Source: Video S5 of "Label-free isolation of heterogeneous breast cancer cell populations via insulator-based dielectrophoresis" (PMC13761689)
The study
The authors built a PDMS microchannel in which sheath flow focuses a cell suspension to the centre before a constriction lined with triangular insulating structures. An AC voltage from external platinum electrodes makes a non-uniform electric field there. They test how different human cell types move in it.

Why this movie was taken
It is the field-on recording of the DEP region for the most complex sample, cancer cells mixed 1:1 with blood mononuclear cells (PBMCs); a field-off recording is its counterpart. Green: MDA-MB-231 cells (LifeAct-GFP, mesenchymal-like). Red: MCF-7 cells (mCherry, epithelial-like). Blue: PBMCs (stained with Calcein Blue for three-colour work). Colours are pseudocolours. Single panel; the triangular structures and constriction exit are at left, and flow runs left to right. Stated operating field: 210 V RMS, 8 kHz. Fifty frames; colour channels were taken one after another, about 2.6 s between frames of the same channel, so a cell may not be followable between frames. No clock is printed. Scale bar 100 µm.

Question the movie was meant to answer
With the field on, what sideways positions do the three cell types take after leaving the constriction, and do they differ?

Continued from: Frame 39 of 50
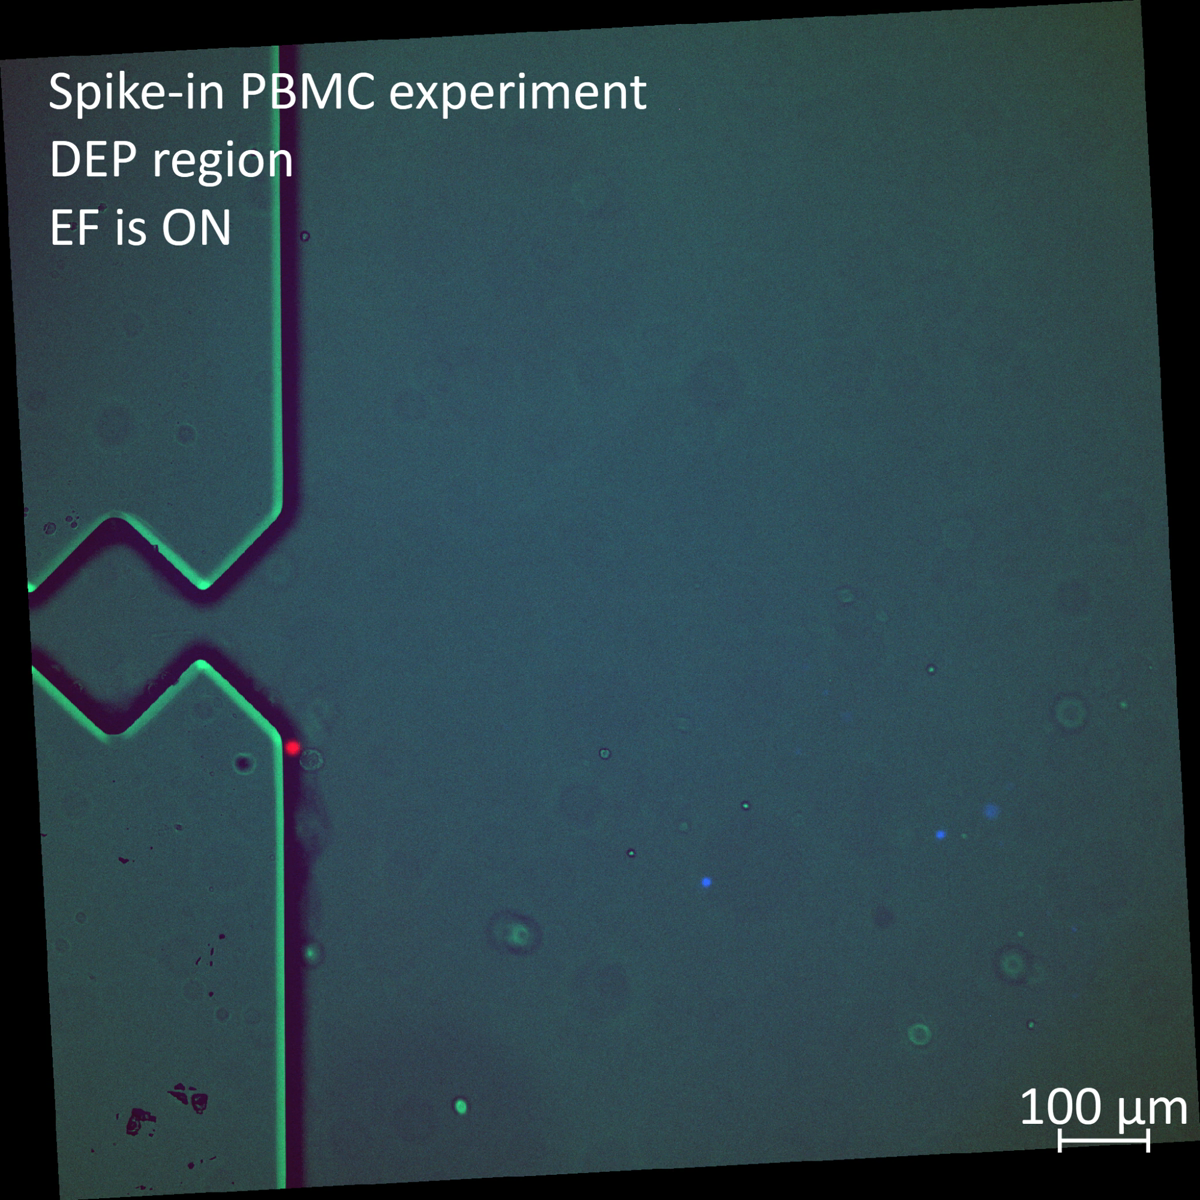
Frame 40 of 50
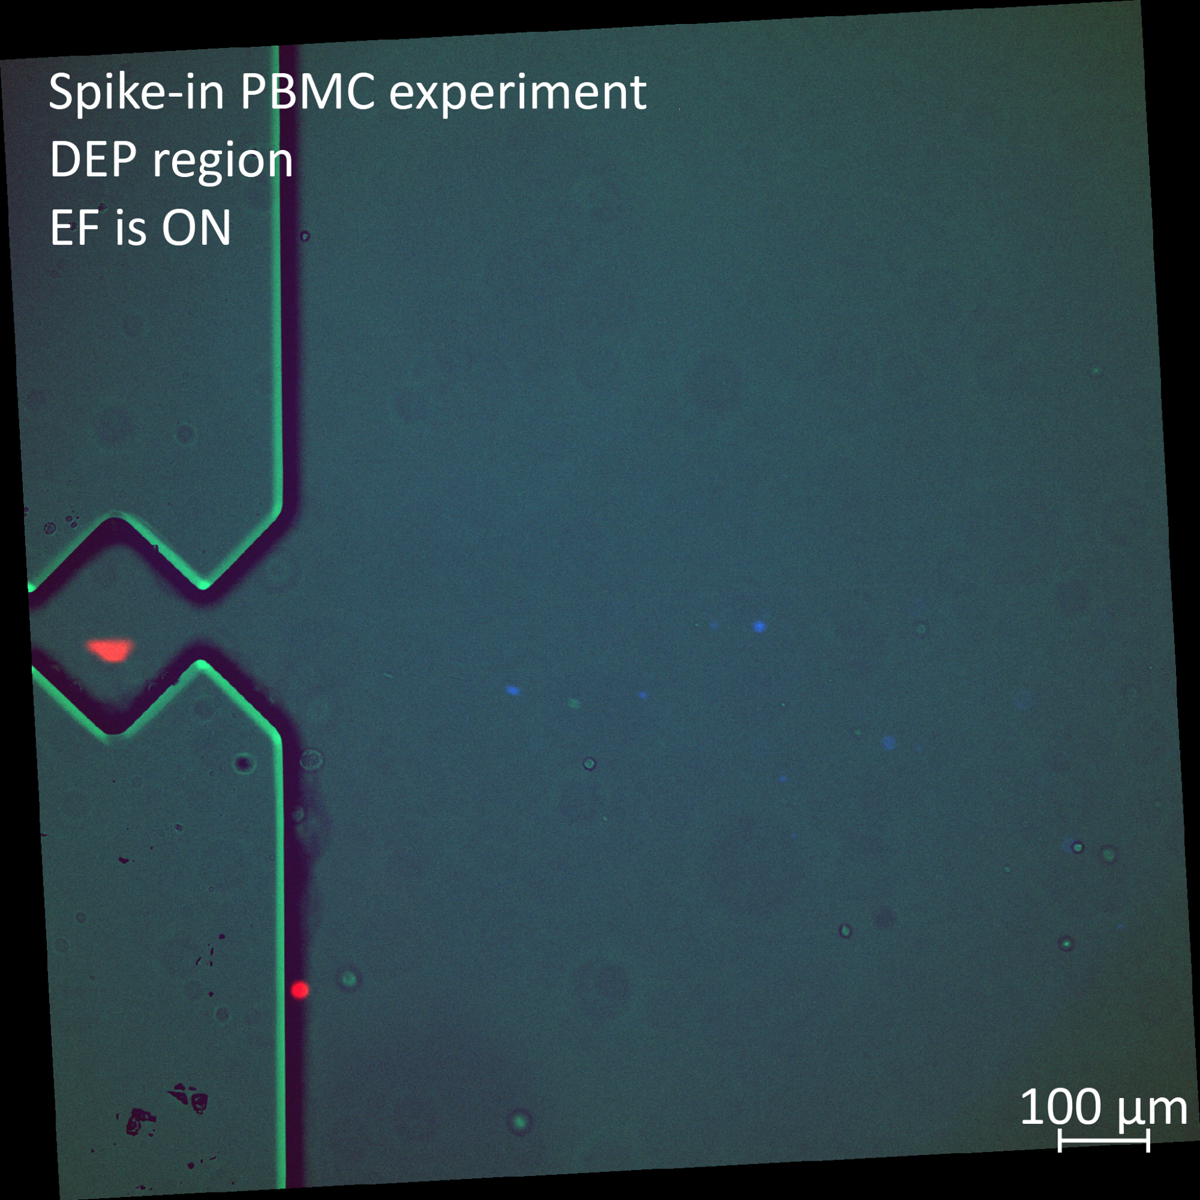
MCF-7 cells are arriving in the constriction as a probable cluster or side-by-side group. A bright mCherry signal, about 50 µm long, lies between the last triangles, centred only about 30 µm off axis on the usual side. It tapers away from the axis, probably smeared by faster central flow during exposure. If it is a cluster, it should feel strong DEP, yet it has not reached the wall here.

The MCF-7 cell at the outlet corner was not held: it is gone, and another lies against the wall about 400 µm out. If they are the same cell, it moved about 270 µm, far faster than earlier creep. A small unlabelled outline now at about 205 µm could instead be the corner cell after mCherry loss.

No MDA-MB-231 cell is clear in this frame: the outlines about 390 and 545 µm out carry no net LifeAct-GFP and cannot be matched to the cells seen before. The two earlier MDA-MB-231 cells were therefore probably carried out of view. The clearest PBMCs span 0–170 µm, keeping their inner bias.

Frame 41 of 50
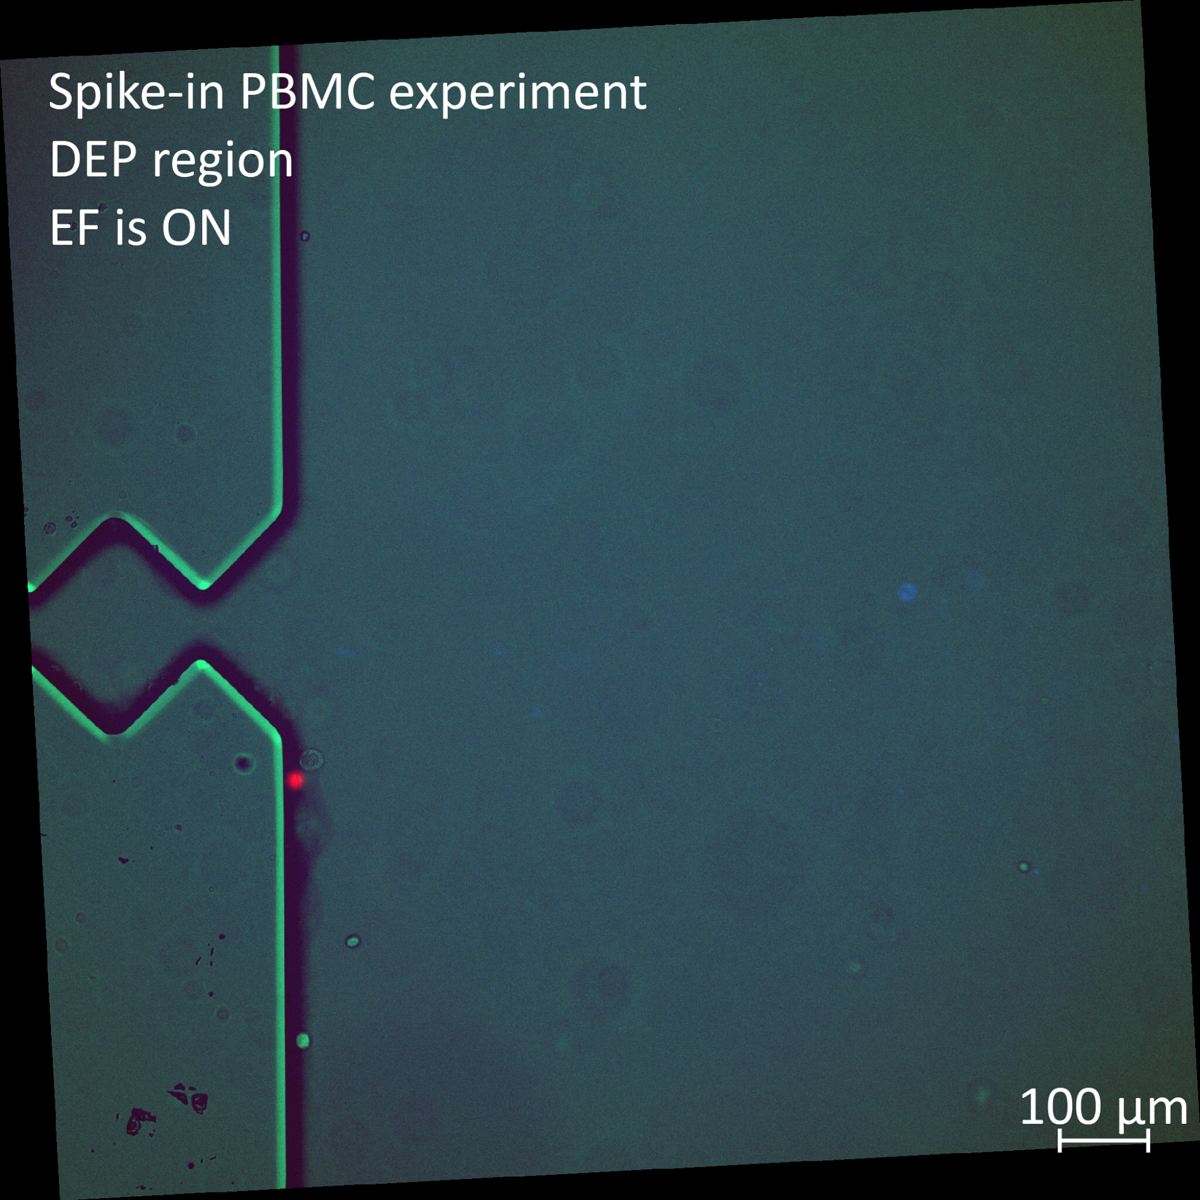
The MCF-7 group has cleared the constriction, and no matching cluster appears in the outlet. It probably stayed in the fast central flow and crossed the view within one frame interval, so a cluster's larger DEP force may not guarantee wall capture. The single MCF-7 cell now at the outlet corner, about 170 µm off axis, could be a member that separated, or a newcomer.

An MDA-MB-231 cell lies against the outlet wall about 455 µm out. Its LifeAct-GFP is intense, many times brighter than the outline an unlabelled cell leaves in this channel, so it is not an MCF-7 cell that has lost mCherry. It shows that MDA-MB-231 cells reach the same wall path. Other outlines, about 345, 375 and 520 µm out, carry no net LifeAct-GFP and cannot be assigned.

Most visible PBMCs lie within about 180 µm, including two 35–45 µm on the opposite side, which maintains their inner bias. The permeabilised corner cell still persists, but the smaller outline at 205 µm has gone, so that one was not firmly attached.

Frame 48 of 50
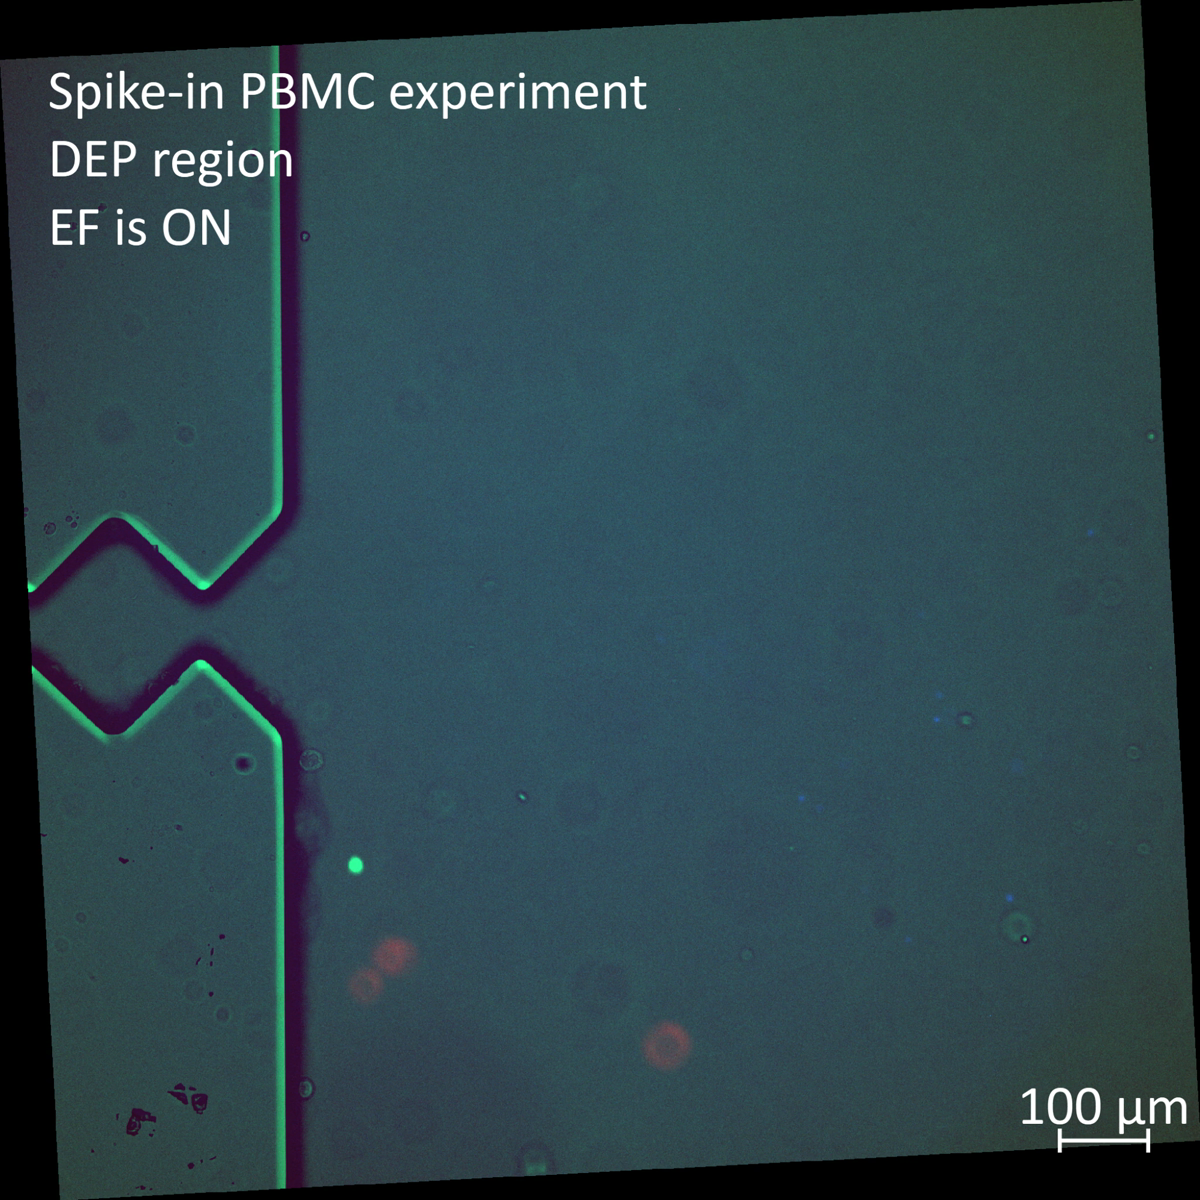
The cancer cells come through in small successive groups, and the two types still do not keep a fixed order, even compared at similar distances beyond the exit. In frame 43 an intense MDA-MB-231 cell lay about 575 µm off axis, outside a two-lobed MCF-7 signal at 240 µm. A train of four MCF-7 cells, about 280–505 µm out, followed in frame 44, and by frame 45 both types were at about 425–445 µm. Now a compact MDA-MB-231 cell at 265 µm lies inside a close MCF-7 pair at about 360 and 395 µm, with a third MCF-7 cell at 460 µm. The pair is defocused, so different depths and streamlines could explain this; cohesion is possible.

Another MCF-7 cell was permeabilised in frame 42. It lay about 190 µm out in the open outlet, trailing a plume of mCherry along the flow; by frame 43 its mCherry was gone, yet its outline is still there now. It has probably stuck to the floor or ceiling of the channel.

PBMCs lay mostly 20–180 µm out in frame 45. Now they reach about 300 µm, with one 100 µm on the opposite side, so their inner bias persists with overlap. The MCF-7 cell at the outlet corner had left by frame 42, so it was not held; the permeabilised cell stays.

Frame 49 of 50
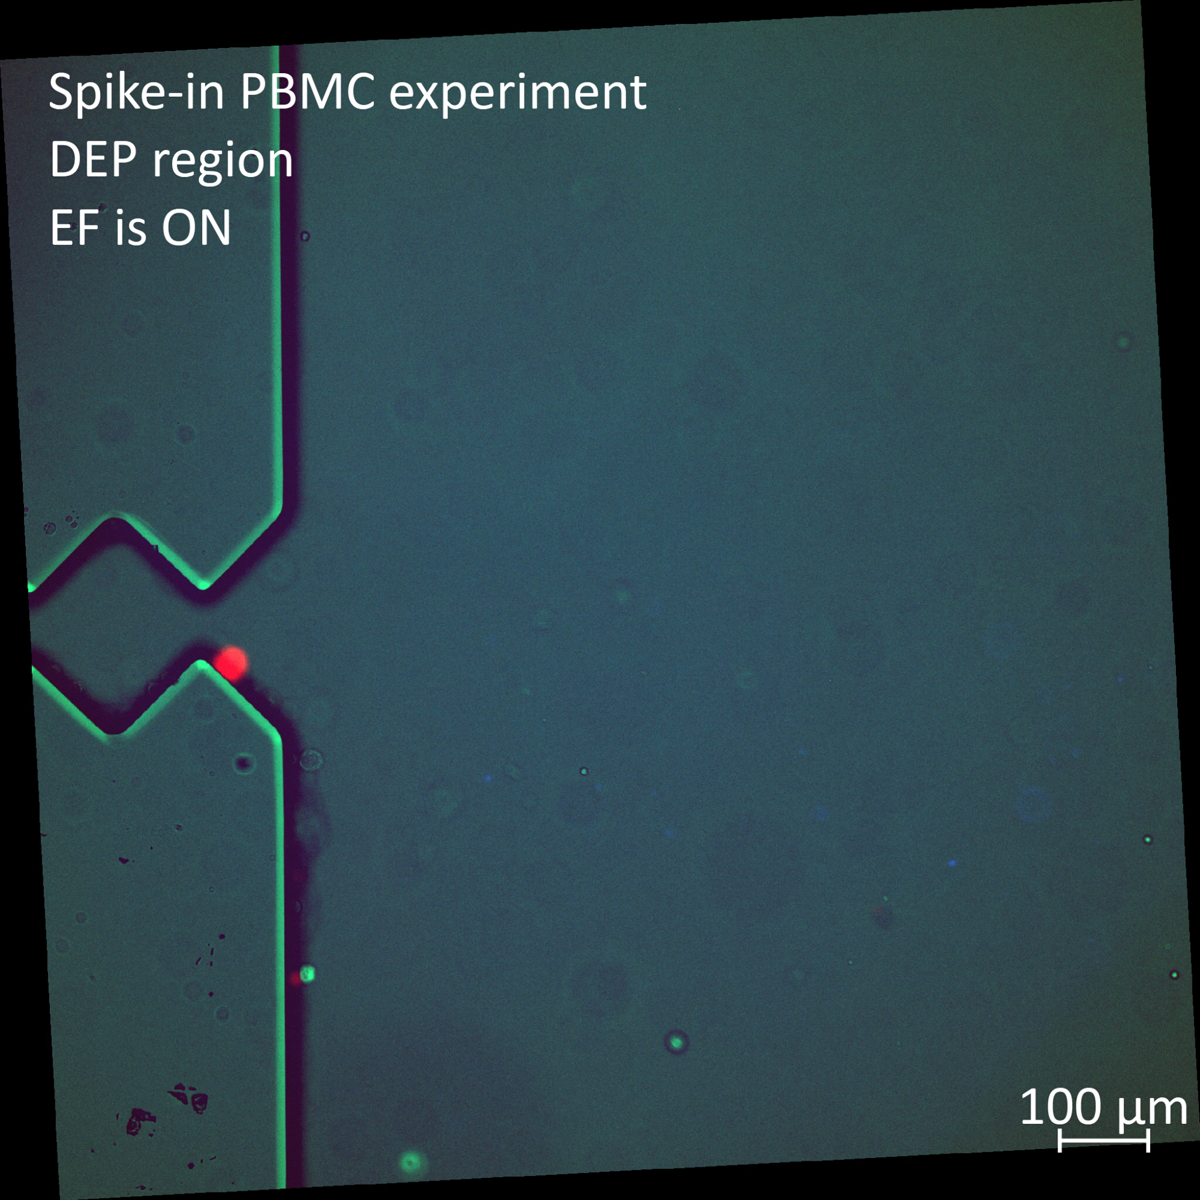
An MCF-7 cell or small cluster is rounding the last insulator tip, close against its downstream flank. Its intense mCherry signal is centred about 40 µm off axis and about 40 µm wide, so a cluster or defocus is likely. It is round, unlike the smeared group in frame 40, suggesting slower motion here. Positive DEP toward the tip fits, although near-wall drag would also slow it.

On the outlet wall, about 385 µm out, a compact MDA-MB-231 cell sits beside a small MCF-7 signal. They lie side by side across the wall rather than along it, so a contacting mixed pair is likelier than one cell sliding between channel exposures. Another MDA-MB-231 cell lies about 590 µm out. A sharp outline at about 460 µm carries no net LifeAct-GFP and is not counted. A dim MCF-7 signal lies on the wall at about 275 µm.

PBMCs lie about 30–260 µm out, well inside the cancer cells of this frame. Their lean matches the field-off stream, so the contrast comes from the cancer cells being moved outward rather than from PBMCs being moved too. The defocused MCF-7 pair has been carried away.

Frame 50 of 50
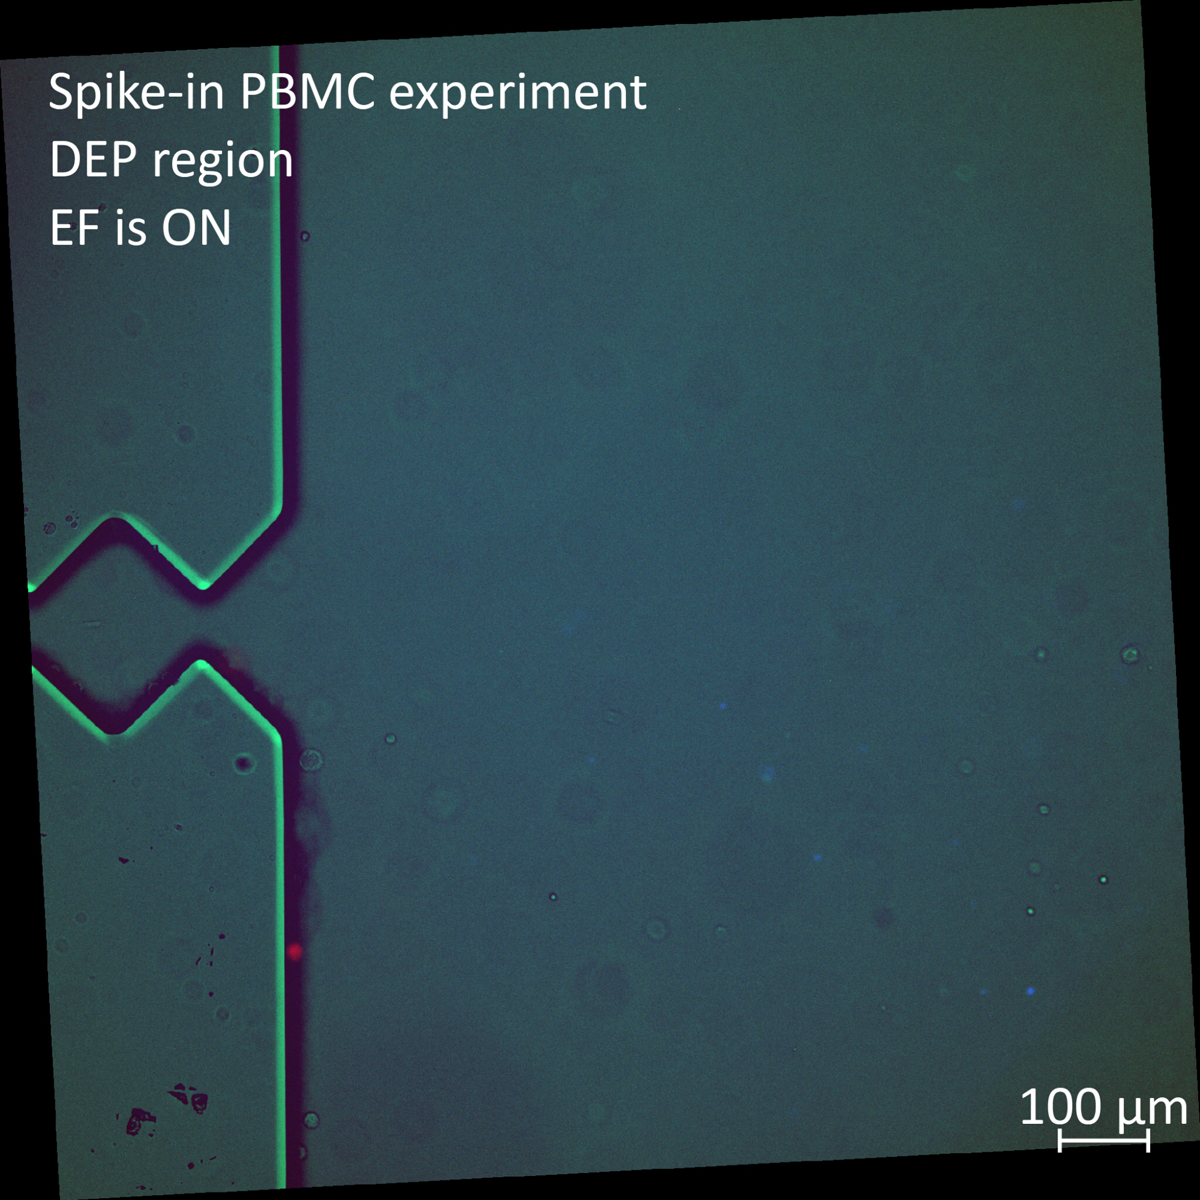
The MCF-7 cell or cluster at the last tip has lost about 95% of its mCherry in one frame interval, leaving a faint trace and hazy outline in almost the same place, as in frame 5. Permeabilisation by the strong field, with soluble mCherry washing out, is the likeliest explanation, because the same change elsewhere came with a visible stream of mCherry. Here the movie ends before departure of the cells can be excluded.

The side-by-side pair has gone from the outlet wall. One MCF-7 cell now lies about 360 µm off axis, perhaps the dim one from about 275 µm moving along the wall. No MDA-MB-231 cell is clearly identifiable.

PBMCs mostly lie from the axis to 255 µm out, with two compact ones near 400 µm. Across the movie, PBMCs stay inside the cancer cells, while MDA-MB-231 and MCF-7 cells overlap without a stable order. The field-off recording separates DEP from flow: without the field all three types leave near the axis and fan gently to this side, no cancer cell touches the wall, and PBMCs lie where they do here. The modest shared lean is therefore flow; the cancer cells' wall-side displacement is DEP.

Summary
Cells leaving the constriction carry the combined effects of flow and polarisation. An intact membrane insulates a conductive cytoplasm; in other work, tumour cells are larger and more folded than blood cells, so they are attracted to high field at lower frequencies (PMC3980488). No clock is printed; at about 2.6 s per frame, the movie spans about 127 s.

From about 8 s, MCF-7 cells met the tip flanks on one side. MCF-7 and MDA-MB-231 cells then left repeatedly in small groups, often along that outlet wall (about 18, 44, 81 and 112 s). This fits positive DEP followed by slow near-wall transport. PBMCs more often followed inner paths, clearest in their burst at about 65 s. Some cancer cells stayed central, including an MDA-MB-231 streak at about 91 s, and a probable MCF-7 group was off the wall at about 101 s. Several MCF-7 cells lost their mCherry near the insulators, some with a visible stream of leaked protein. At the end, one MCF-7 cell remained at the outlet wall while PBMCs fanned out downstream.

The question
Yes for cancer cells against PBMCs; no for one cancer type against the other. Beyond the outlet wall region, MCF-7 and MDA-MB-231 detections both had a median of about 420 µm off axis, and PBMCs about 145 µm, with outliers to about 550 µm. Detections are not independent tracks. In the field-off recording the medians were about 60, 90 and 140 µm, and no labelled cancer cell touched the tips or outlet wall, whereas MCF-7 cells were at the wall in 30 of 50 field-on frames. The modest lean shared by all is therefore flow, the extra displacement of cancer cells is DEP, and PBMCs moved little. Frames 17 and 26 best show the PBMCs' inner bias; frames 1, 33 and 50 its outliers. The cancer types have no stable order: MCF-7 lay farther out in frame 8, MDA-MB-231 in frame 43, and frames 18 and 32 mix them. Defocus limits single positions, and the GFP channel also outlines unlabelled objects. Attraction to one side only probably reflects where the focused stream entered; in the two-type co-culture recording with the field on, cells reached both walls.

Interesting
1. MCF-7 cells become permeabilised near the insulators. mCherry fell by about 80–95% within one frame interval in frames 4–5, 10–11, 24–25, 42–43 and 49–50, and a stream of mCherry left the cells in frames 5, 11, 28 and 42. No such stream appeared with the field off. Confidence in leakage is high, except in 49–50; that the field causes it is likely, since induced membrane voltage rises with cell size and local field (PMC3980488). A membrane-impermeant dye and a voltage series would test this. It matters for recovering living cells.

2. The body fixed at the outlet corner is one of these cells. It kept its outline while losing mCherry in frames 10–12, swelled from about 14 to 22 µm, slid about 20 µm and stayed to the end (about 100 s). Two more MCF-7 cells kept their place after losing mCherry, from frames 24 and 42. Switching the field off would separate adhesion from DEP holding.

3. MCF-7 cells sometimes travelled as possible pairs or clusters (frames 18, 40, 48), and mixed pairs appeared in frames 9 and 49. Cohesion or field-induced dipole attraction could change their deflection. Confidence is low. Simultaneous-channel imaging, E-cadherin blocking and field switching would distinguish these.

